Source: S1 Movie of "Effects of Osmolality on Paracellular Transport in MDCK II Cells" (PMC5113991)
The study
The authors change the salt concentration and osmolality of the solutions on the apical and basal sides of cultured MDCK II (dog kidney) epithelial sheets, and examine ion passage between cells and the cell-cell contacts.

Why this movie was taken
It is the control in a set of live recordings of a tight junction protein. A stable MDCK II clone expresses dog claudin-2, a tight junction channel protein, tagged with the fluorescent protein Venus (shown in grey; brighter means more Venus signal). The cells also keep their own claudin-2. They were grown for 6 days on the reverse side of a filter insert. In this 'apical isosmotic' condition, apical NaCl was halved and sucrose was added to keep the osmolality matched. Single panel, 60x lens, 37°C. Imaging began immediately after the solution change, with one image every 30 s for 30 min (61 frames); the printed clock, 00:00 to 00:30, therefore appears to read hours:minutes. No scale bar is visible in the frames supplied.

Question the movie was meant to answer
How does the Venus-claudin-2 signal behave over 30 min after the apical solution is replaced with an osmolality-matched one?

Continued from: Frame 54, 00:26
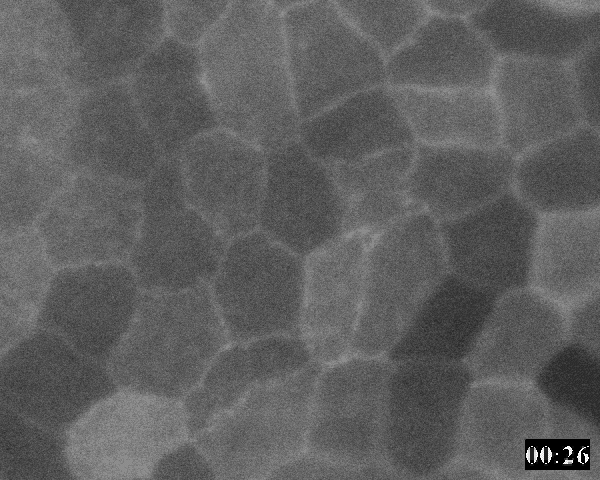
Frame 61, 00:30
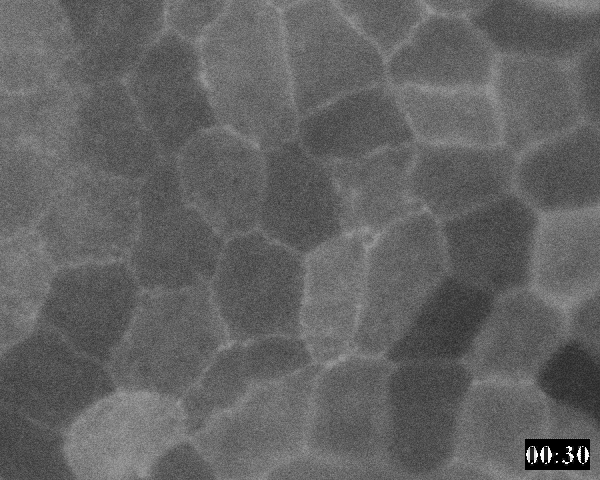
The sheet reaches thirty minutes in low apical salt with its packing intact. The nearly dark cells at the lower right keep their angular corners and neighbours, so the salt gradient alone has not caused separation or visible swelling. Their outlines are about 4-7% smaller in projection than at the start, while several brighter neighbours differ by less than 3%; a changed section height or blur probably explains this, but a slight loss of volume cannot be excluded.

Venus-claudin-2 still marks the same contacts, including the upper-right borders and the three-cell corner at the right edge. Signal in cell bodies and borders fluctuates together, without selective loss at junctions. Borders among dark cells at the left stay readable through small focus changes, and the diagonal contact at the lower centre is as uneven as before. The central concentration persists at its corner.

In other MDCK cells, photobleaching found only about a sixth of junctional claudin-2 mobile (PMC9246906), which fits this stable location. Claudin-2 is also continuously internalised and recycled there (PMC3291620), so constant location cannot exclude balanced turnover, altered pore activity or small changes hidden by the drifting signal and focus.

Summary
MDCK II cells form a sheet sealed by tight junctions, where claudin-2 is known to form pores for small cations and water. Halving apical NaCl creates a salt gradient, but sucrose matches osmolality, so little net osmotic water flow should result. At 00:00 the sheet is confluent, with very uneven Venus-claudin-2 levels between cells and readable contacts mainly among right-hand cells. Through 00:05 and 00:12, cells keep their neighbours and corners while more central contacts become traceable. By 00:19 to 00:30, left-hand contacts are outlined too. Boundaries between bright and dark cell bodies sharpen at the left and soften at the right over the same time, so a tilted sheet passing through focus explains this better than new junctions. Signal drifts down and jumps up across whole fields (near 2, 6, 12, 17 and 26 min), by almost the same amount in nearly dark and bright cells, pointing to background or display offset. The difference between bright and nearly dark cells also falls by roughly 10-20%, which fits some bleaching. No gaps, neighbour exchange or marked swelling appear; the sheet slides as a whole by about a tenth of a cell width. Nearly dark cells narrow by about 4-7% in projection, probably through section height or blur. The cells probably hold volume and adhesion without osmotic stress.

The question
Venus-claudin-2 stays on the same resolvable contacts for 30 min after the osmolality-matched change, with no clear selective loss, break-up or redistribution. The round, low-signal structures that open at contacts and vanish in the paper's apical hyposmotic movies do not appear here, so they are not a routine feature of these junctions under imaging. The movie answers clearly for large changes in location at the right and centre: compare the upper-right borders and those around the nearly dark lower-right cells at 00:00, 00:12, 00:19 and 00:30. Overall the answer is partial. Left-hand contacts are mostly unreadable at 00:00. Left and central contacts stand out about 1.6 to 2 times more strongly by 00:30 as they come into focus, while right-hand ones change little, so modest recruitment is unlikely but not excluded. There is no recording before the solution change, and the signal cannot report pore activity, cell height or unlabelled claudin-2.

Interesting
1. One clone contains neighbours with very different Venus-claudin-2 levels, persisting from 00:00 to 00:30. The difference is clear; uneven expression or transgene silencing is a guess. Re-cloning, with Venus and total claudin-2 measured per cell, would test this. One neighbour can be enough to label a contact: in other MDCK cells, tagged claudin-2 made by only one of two neighbours was still anchored at their junction (PMC9246906).

2. A concentration at a central three-cell corner persists throughout and looks ring-like from about 00:08 onward. Its persistence is fairly certain, its identity is not: membrane fold, small loop of contact or junction-associated vesicle. It has a bright rim and lasts over 20 min, unlike the short-lived low-signal circles of the hyposmotic movies. Fast confocal z-stacks with a membrane dye, a ZO-1 marker and an endocytic tracer would separate these.

3. Upper-right borders are scalloped at 00:00 and on average about a third less wavy after about 00:18, with single images varying around that trend. Blurring the early images as much as this side of the sheet softens reproduces the whole loss, so focus is sufficient; membrane fluctuation, slight volume change or altered actomyosin tension remain possible, with low confidence. Focus-locked z-stacks of untreated and osmotically challenged sheets, plus laser cuts or myosin inhibition, would test this.

